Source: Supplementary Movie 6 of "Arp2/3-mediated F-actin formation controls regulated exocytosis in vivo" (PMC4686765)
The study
The authors image secretion of single large granules (3-8 µm, filled with mucin-type cargo) in third-instar larval salivary glands cultured ex vivo, and test what the actin cytoskeleton does in it.

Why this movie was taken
It is part of the basic description of secretion, in glands with no inhibitor or RNAi. Glands expressing Lifeact-GFP were soaked in a small far-red dextran (Alexa 647, 10 kDa) so that it filled the gland lumen, then given the steroid hormone 20-hydroxyecdysone for about 90 min to trigger secretion. Left panel, cyan: dextran, marking the lumen and any space open to it. Right panel, green: Lifeact-GFP, reporting F-actin. Both panels show the same field. Confocal; the printed clock runs from 00:00:00 to 00:05:00, read as 5 min (hours:minutes:seconds; the format is not stated). Frame interval not stated. Scale bar 5 µm.

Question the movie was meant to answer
Where and when do dextran and F-actin signals change at a secreting granule, and how do the two compare in time?

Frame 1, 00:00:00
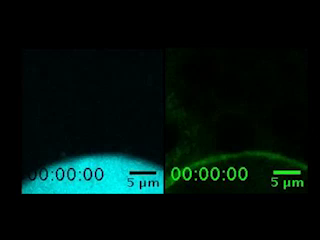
A larval salivary gland is a tube of large secretory cells around a lumen, and here the apical face of the epithelium is about to be watched for a granule fusing with it. By the late third instar these cells are packed with granules of mucin-type glue protein, and ecdysone triggers their release. Each granule must dock, fuse through a pore and push out a viscous cargo. A granule several micrometres wide is hard to empty by membrane collapse alone, so force from actin is a plausible aid. The two reporters separate these steps: 10 kDa dextran should enter a granule only once a pore connects it to the lumen, while Lifeact-GFP shows when F-actin gathers on its membrane.

At this moment no granule in view is open. Dextran fills the lumen and stops at the curved apical surface, leaving the cell interior dark, so the apical barrier is intact. F-actin forms a thin, continuous cortex along that same boundary, with only weak, patchy signal deeper in the cell. Rounded areas lacking Lifeact above the cortex are probably unfused granules, though their cargo is unlabelled, and none carries a distinct actin coat. This is the baseline for timing both signals.

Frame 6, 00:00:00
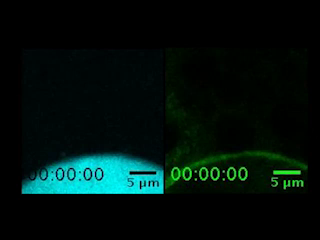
The apical surface shows no new step: the clock still reads 0 and this is almost certainly the first image held on screen, so the gland has had no time to act. Dextran still stops at the smooth apical boundary, and Lifeact still marks only the cortex beneath that membrane and the weak, patchy signal deeper in the cell. The rounded Lifeact-poor area just above the cortex, probably a granule waiting close to the membrane, excludes dextran and so shows no sign of a pore.

A repeated image cannot tell how long a granule waits before fusing, nor how much the cortex fluctuates from moment to moment. The baseline therefore still rests on a single time point.

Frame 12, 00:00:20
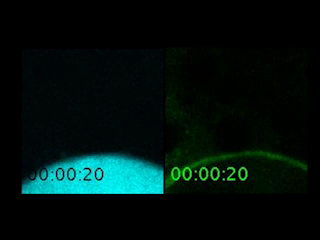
The apical surface stays closed through the first real time step, 20 s by the clock: no granule has gained an open connection to the lumen. Dextran still ends at the smooth apical boundary. The rounded Lifeact-poor area above the cortex, about 6-7 µm across and so within the known granule size range, keeps its place with no actin coat. It is probably a granule close to the apical membrane but not yet fused. Whether it is docked cannot be told, because neither reporter labels the granule membrane or fusion machinery.

The cortex is continuous but not uniform: the short stretch directly beneath this granule is about a quarter to a third dimmer than the cortex on either side, in this image and the first. Locally thinner cortical actin, or the granule pressing on the membrane, would fit.

If images are 20 s apart, dextran entry and actin arrival closer together than that cannot be put in order.

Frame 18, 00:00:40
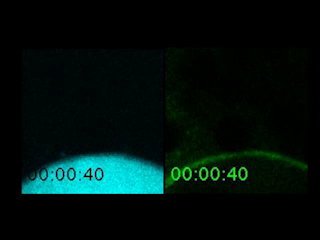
The apical surface is still at rest at 40 s: no granule has opened to the lumen, and none has gathered an actin coat. Dextran stops at the same boundary, and the Lifeact-marked cortex keeps its curve. A faint dextran speck just outside the lumen edge has been there from the start and has not grown into a granule-sized space, so it is not evidence of fusion.

The probable granule above the cortex also holds its place and still lacks Lifeact at its rim. Being close to the apical membrane for 40 s has therefore not been enough to bring visible F-actin onto it, which weakly argues against a coat that builds up slowly well before fusion. The cortex between it and the lumen has no gap, but remains about a third dimmer than on either side, as at the earlier times, so the weak stretch is a standing feature rather than a new clearing.

The clock has again moved by 20 s, which supports that interval as the limit for ordering the two signals.

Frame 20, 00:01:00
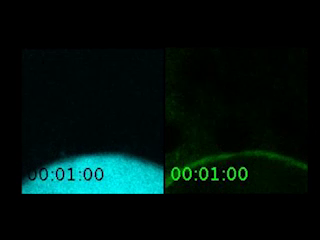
The apical surface has still not opened at 1 min, but the weak stretch of F-actin cortex beneath the probable granule has dimmed slightly further. Lifeact there was already about a third below the cortex on either side; its lowest point now drops further while the flanks hold. A local loosening of cortical actin, or the granule pressing against the membrane, could produce this. In other work on this gland, apical F-actin is reported to clear at the site before the fusion pore forms [PMC10038153]. The new dimming is small, so noise or a slight focus shift could also explain it; the standing weak spot is better supported.

Dextran has not entered the granule and its boundary shows no matching indentation, so there is no sign of an open pore. The granule also still lacks an actin coat. If this site fuses next, the weak cortex would be a candidate marker of where it happens.

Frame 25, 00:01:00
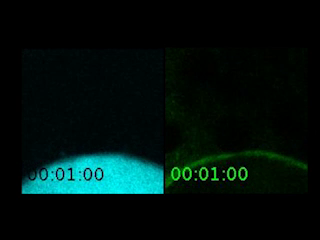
The apical surface shows no new step: the clock still reads 1 min, and this is almost certainly the same image held on screen, so the gland has had no time to act. Dextran still stops at the lumen edge, and the probable granule next to the cortex remains closed and without an actin coat.

The short stretch of dimmer Lifeact beneath that granule is still there, but a repeated image cannot confirm it. Whether the cortex is really loosening at a future fusion site, or the dip is only noise or focus, must wait for the next clock step. A true local clearing should persist or deepen there, or be followed by dextran entering the granule above it; a fluctuation should even out.

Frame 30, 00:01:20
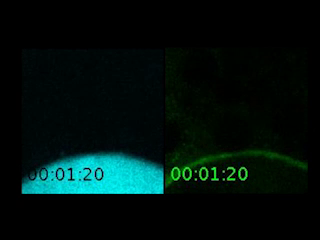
The apical surface is still closed at 1 min 20 s, and the actin cortex beneath the probable granule remains continuous but weak. Relative to the cortex on either side, the short stretch is back to about two thirds as bright, as it was before 1 min, and no dextran has entered the cell above it. The extra dimming at 1 min may thus have been noise, a small focus shift or ordinary cortical turnover. The underlying weak spot has lasted through every image so far, so it is not a passing fluctuation, although nothing yet shows that it leads to fusion.

The granule still lacks a Lifeact coat at its rim; the weak haze around it is no stronger than the patchy cytoplasmic signal. It has therefore stayed near the apical membrane for about 80 s without gathering visible F-actin, which adds slightly to the case against a slow build-up of actin long before fusion, provided this granule does go on to fuse.

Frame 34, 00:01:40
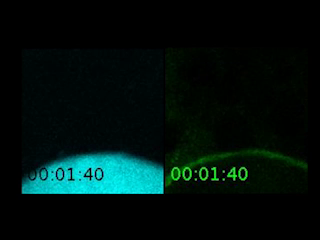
The apical surface is still closed at 1 min 40 s: no granule has opened to the lumen and none has gathered an actin coat. The Lifeact-marked cortex remains continuous and keeps its curve. The stretch beneath the probable granule is still about a third dimmer than the cortex on either side, as it has been from the start, with no further clearing.

The faint dextran haze at the lumen edge, present from the first image, is a little more diffuse but has not become a rounded, granule-sized space, and the cortex beside it carries no new actin structure. A few weak Lifeact specks in the nearby cytoplasm form no ring.

Ecdysone has made the gland ready to secrete, but this patch of membrane has now gone 100 s without a detectable fusion. Individual granules therefore probably fuse at separate times, set by local docking and priming that neither reporter shows.

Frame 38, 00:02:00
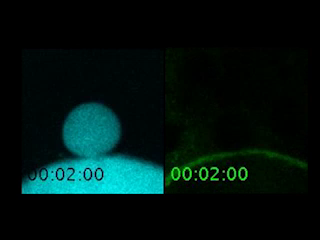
The probable granule has fused: between 1 min 40 s and 2 min a pore opened, and dextran from the lumen now fills a round space centred on the Lifeact-poor area and joined to the lumen by a neck. This confirms that area as a secretory granule. Small dextran can cross a few micrometres in seconds, so its even spread fits a pore open long enough for mixing. The granule's dextran is still only about 60% as bright as the lumen's, probably because mucin cargo takes up space, though slow filling through a narrow pore is possible.

The dextran-filled space is about 10 µm across, against 6-7 µm for the Lifeact-poor area before, so the granule has probably swollen on fusing; glands imaged in other work also show swelling at fusion [PMC10501449].

The Lifeact image has not caught up. It still shows the small dark area with cytoplasmic haze where dextran already reaches, so it was probably recorded just before the granule opened and swelled. The missing coat and unbroken cortex therefore describe the cell before fusion, and cannot yet show that the pore preceded actin.

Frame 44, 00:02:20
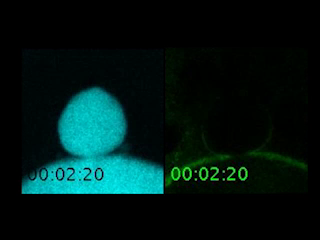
The fused granule is still swelling and is starting to gather actin, but it has not begun to empty. Its dextran-filled profile has grown by roughly a fifth in width, to about 12 µm, and more in depth, and the dextran is brighter, nearly matching the lumen. Water and dextran entering as the mucin hydrates and loosens would explain both; pressure from the lumen could add to it. The larger surface needs extra membrane, perhaps drawn from the apical surface through the neck. The bluntly pointed inner end may reflect crowding by unseen neighbours.

The Lifeact panel now shows the swollen granule too: the haze around the old dark area is gone, and a faint, incomplete coat lies along both flanks, strongest nearer the neck. The apical cortex has a clear gap about 2 µm wide at the neck, exactly where it had been weakest all along. Because the last Lifeact image probably preceded fusion, this gap could have opened just before or just after the pore. Visible actin appears less than 40 s after dextran, and probably within about 20 s of swelling. Because the granule is still expanding, this thin coat is not yet visibly squeezing it.

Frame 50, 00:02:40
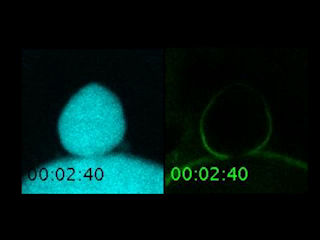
The fused granule has now assembled F-actin around almost its whole membrane, while its swelling has nearly stopped. Within 20 s, the faint flank arcs have become a nearly continuous Lifeact shell at the dextran edge, brightest near the neck and weakest at the inner pole. Together with the earlier arcs, this gradient suggests that assembly begins near the neck and spreads inward. Apical lipids or Rho activators entering the granule membrane through the neck could produce that order, with new filaments nucleated in place; neither is labelled here.

The neighbouring cortex is dimmer, especially on the side with the brightest coat. Actin may be redistributing to the granule, but a focus shift could contribute.

The granule is slightly narrower yet longer toward the cell interior, so its volume has probably changed little. Stronger actin at the flanks could be starting to squeeze the sides, but there is no net emptying yet. Dextran still connects through the neck, where Lifeact leaves a gap, keeping a route open for cargo.

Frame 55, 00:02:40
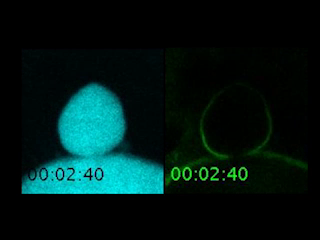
The granule shows no new step: the clock still reads 2 min 40 s and this is almost certainly the same image held on screen, so the cell has had no time to act. The granule remains full-sized and joined to the lumen, inside a Lifeact shell that is strongest near the neck and faint at the inner pole.

The repeat therefore cannot show whether swelling has really stopped or whether the coat is still spreading inward. The next clock step can separate the possibilities. If the shell is contractile, probably with myosin that is not labelled here, the dextran-filled space should shrink while the coat stays on its edge. If the actin mainly stiffens the membrane and limits swelling, the granule should hold its size as the shell becomes more even.

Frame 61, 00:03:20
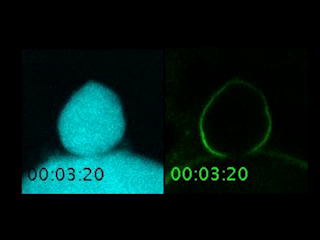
The fused granule has completed its F-actin shell but is still not emptying. At 3 min the Lifeact coat had strengthened along the flanks while the inner pole stayed faint; by 3 min 20 s the pole is clearly coated too. Stepwise filling from the neck inward supports assembly spreading over the membrane, although brightness still favours the flank nearest the neck.

The dextran-filled space keeps its width and lengthens slightly at the inner pole, so swelling has essentially stopped and there is no net squeezing. About 60 s after actin first became visible, a coat alone has therefore not expelled the contents. For now it fits a stiffening role better, but contraction may simply lag, perhaps until enough myosin (unlabelled) arrives or filaments are crosslinked.

The neck remains open to dextran and free of visible actin. The neighbouring apical cortex has dimmed further, which fits actin redistribution, but the lumen edge is also blurrier, so a focus shift may contribute.

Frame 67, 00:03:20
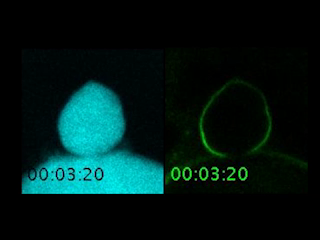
The granule shows no new step: the clock still reads 3 min 20 s and this is almost certainly the same image held on screen, so the cell has had no time to act. The granule remains full-sized and open to the lumen inside its Lifeact shell, with actin absent only at the neck.

The repeat adds no evidence that the coated granule is stable, so the case for a stiffening role still rests on the earlier clock steps. Those steps cannot exclude contraction that begins late. If the shell is going to squeeze, the dextran-filled space should shrink toward the neck with Lifeact staying on its edge. If Lifeact instead fades while the granule keeps its size, the coat would look more like a temporary support. Dextran can report the size of this space but not mucin release, because the cargo is unlabelled.

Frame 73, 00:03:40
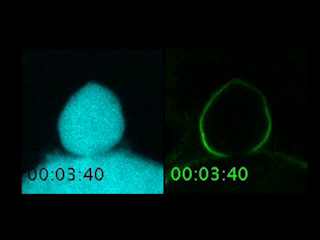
The granule is holding its size inside a complete F-actin shell, and emptying has still not clearly begun. Between 3 min 20 s and 3 min 40 s, Lifeact at the inner pole becomes stronger and more continuous with the flanks, so the last-coated membrane is catching up, although the flank near the neck stays brightest. The dextran-filled space keeps its width to within 1%. Its inner tip retreats by only a few percent, without a matching inward move of the Lifeact there, so this is too small to count as squeezing.

About 80 s after actin first became visible, the shell is therefore still not producing clear shrinkage. It may be bearing tension against the swollen contents, or contraction may be building against viscous mucin.

The neck is not closing: the dextran bridge is as wide and as bright as before, and the ends of the actin coat still stand about 4 µm apart. In other granules of this gland the pore widens until actomyosin assembles and then constricts as contents leave [PMC10501449]; constriction is not seen here yet.

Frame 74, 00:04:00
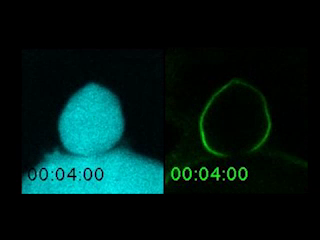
The granule is still holding nearly all of its swollen size at 4 min, about 100 s after its actin coat first became visible, so the shell is not yet driving clear emptying. The dextran-filled space keeps its width to about 1%, and the inner tip barely moves. Lifeact along the upper flanks and inner pole is now more even and continuous, suggesting the coat is still maturing, with the flank near the neck still brightest. One flank looks slightly straighter, perhaps from early uneven tension or a neighbouring granule pressing on it, but this is too small to call contraction.

The neck stays open: dextran bridges to the lumen at the same brightness and the gap between the ends of the coat is no narrower, so there is no sign of pore constriction. A small dextran-filled bump on the nearby apical edge is sharper but has no distinct actin coat; it may be a membrane fold rather than another fusion.

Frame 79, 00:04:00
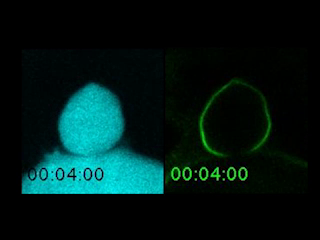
The granule shows no new step: the clock still reads 4 min and this is almost certainly the same image held on screen, so the cell has had no time to act. The granule remains swollen and enclosed by its F-actin shell, which is still open only at the neck, across roughly two fifths of the granule's width.

The repeat adds nothing to the evidence for either stiffening or delayed contraction. The dextran bridge at the neck is slightly dimmer than the lumen, so the real passage may be narrower than the gap in the actin, or may lie partly out of this focal plane. At most a minute of clock time remains. If the shell is going to squeeze within it, the dextran-filled space should shrink while the neck stays open; if the neck closes first, the contents could be trapped.

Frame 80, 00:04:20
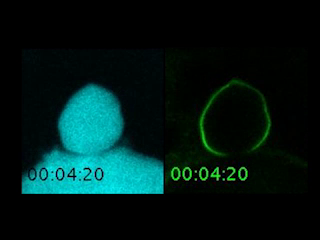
The granule is still swollen and open to the lumen at 4 min 20 s, about 2 min after actin first appeared on it, but a very slow shrinkage may be adding up. The change in this step is only about 1-3%, yet the dextran-filled section is now about 6% smaller than at its largest, and the area enclosed by the coat about 4% smaller, each having crept down at every step since 3 min 20 s. The Lifeact at the inner pole hardly moves, so the sides account for most of the coat's share. Slow contraction would do this; so would a gradual focus change. The coat remains continuous except at the neck. Its upper flank away from the brightest side looks a little flatter and more angular, which could reflect uneven cortical tension or unseen neighbours pressing in.

The neck is no narrower, and dextran still bridges to the lumen. The nearby apical bump has broadened into a low shoulder without an actin coat, suggesting a shifting membrane fold more than a second fusion. The neighbouring cortex is fainter again, though slight defocus could contribute.

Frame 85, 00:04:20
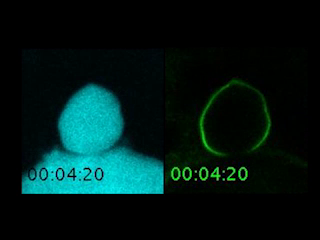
The granule shows no new step: the clock still reads 4 min 20 s and this is almost certainly the same image held on screen, so the cell has had no time to act. The granule remains swollen inside its F-actin shell, with Lifeact missing only where the granule meets the lumen.

The repeat cannot show whether the flattened upper flank is under rising tension or whether the slow creep in size is real. It does leave the time limit clear: only about 40 s of clock time remains, so full emptying of this granule may well fall outside the movie. If so, the movie would support the order of events, with dextran filling the granule first and the actin coat building up afterward, but would not settle whether the shell squeezes or only supports the membrane. Late contraction would still show as a dextran-filled space that shrinks with Lifeact following its edge.

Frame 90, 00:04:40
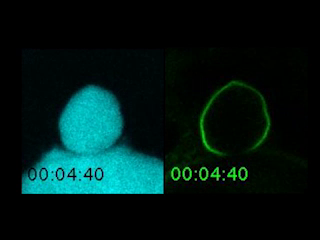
The coated granule goes on shrinking slightly at 4 min 40 s, about 2 min 20 s after actin first became visible. Its dextran-filled section loses about 3% of its area, much like the step before, and this time the Lifeact coat at the inner pole moves inward with the dextran edge. That matching movement is what contraction should produce, unlike the earlier tip retreats, where the coat there stayed nearly put. A gradual focus shift could still contribute.

The flank away from the brightest coat bows slightly inward at its upper part, which suggests uneven tension in the shell or pressure from an unseen neighbour. Myosin could be the source of tension, but it is unlabelled. Lifeact shows no sign of disassembly and is still brightening on the granule, and dextran bridges to the lumen through the actin-free neck, so contents could leave. The granule remains largely full.

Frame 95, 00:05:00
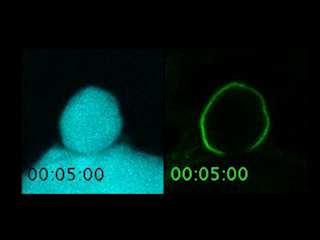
The granule is shrinking a little faster, so late squeezing by its actin shell is now more likely, though it ends the movie still mostly full. The dextran-filled section loses another 4%, and the Lifeact coat at the inner pole again moves inward with it and becomes blunter. Since its largest size, the granule has lost about 13% of its dextran-filled section and the coat encloses about 10% less. The inward bow on one upper flank persists and looks a little sharper, as uneven tension in the shell or pressure from an unseen neighbour would produce. The lumen edge beside the granule moves the other way, toward the cell interior, so drift of the whole field cannot explain the shrinkage, but the blurred lumen edge leaves a focus or tilt change possible.

The actin-free neck is no narrower and dextran still bridges it, leaving a possible exit for mucin.

Dextran fills the granule by 2 min, Lifeact appears by 2 min 20 s and surrounds the granule by about 3 min 20 s, and slow shrinkage follows. The coat thus builds up after fusion, but whether actomyosin drives expulsion needs longer imaging, labelled myosin and cargo, and inhibition.

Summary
An ecdysone-stimulated salivary gland cell secretes glue by fusing a large granule with its apical membrane, which opens the granule to the lumen. Until 1 min 40 s the apical surface stayed closed over a continuous F-actin cortex that was about a third dimmer directly beneath one granule. By 2 min that granule had fused: lumen dextran filled it through a neck. By 2 min 20 s it had swollen to about 12 µm, the cortex had a gap at the neck, where it had been weakest, and Lifeact marked the flanks nearest the neck. The coat was nearly continuous by 2 min 40 s, covered the inner pole clearly by 3 min 20 s and kept strengthening, leaving only the neck free. From its largest size at about 3 min 20 s the granule crept smaller, a little faster after 4 min 20 s, losing about 6% of its width and 13% of its section by 5 min as the coat moved inward too. This could be early actomyosin squeezing, but myosin and mucin are unlabelled, and the movie ends before the granule empties.

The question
Dextran fills the granule first and the F-actin coat builds up afterward, on the membrane of the same granule. Dextran appears between 1 min 40 s and 2 min; Lifeact is first seen on the membrane at 2 min 20 s, faint, incomplete and strongest near the neck, and is still brightening at 5 min. One caution: the Lifeact image labelled 2 min still shows the small, unswollen granule, so it was probably recorded just before fusion, and its missing coat is not proof of a delay. The lag to first visible actin is under 40 s, and probably within about 20 s of swelling; its lower limit is not measured. Other work with the same assay found dextran entering about 54 s before Lifeact on average, with wide variation [PMC10038153]. The movie answers the place and the slow build-up clearly, the exact lag less so, and for one granule. What actin does is only partly addressed: slight shrinkage fits contraction without proving it.

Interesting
The granule is very large after fusion. It measures about 12 µm at 2 min 40 s by the scale bar, beyond the stated 3-8 µm, although the dark area it is centred on was 6-7 µm before. I am confident of the position and of both sizes if the bar is right. Swelling at fusion is known, but one measured example grew only 27% in area [PMC10501449]; fusion with another granule, or an off-centre section beforehand, could add to it. Labelled cargo and membrane in 3D would test this.

The cortex was weakest from the first image just where the neck later formed. This may mark a prepared fusion site or a granule pressing on the membrane. Confidence is moderate, from one site; many fusions at faster frame rates would tell whether thinning predicts them.

The cortex beside the coated granule loses about three quarters of its Lifeact between 2 min 20 s and 5 min, well beyond the fading elsewhere, while the lumen edge rises into shoulders on both sides of the neck. In the study's myosin movie, also untreated, the cortex on one side of a granule roughly halves as the coat forms and recovers as the granule shrinks. Actin may be redistributing, but the lumen edge also blurs, so confidence is moderate to low; z-stacks with a membrane marker and photoconvertible actin would help.

The coat fills from neck to pole, probably following a signal that spreads from the apical membrane. In the study's PI(4,5)P2 movie, that lipid's sensor marks a fused granule before Lifeact does, which fits. I am fairly sure of the order but not the cause; active-Rho sensors and blocking the lipid would test it.

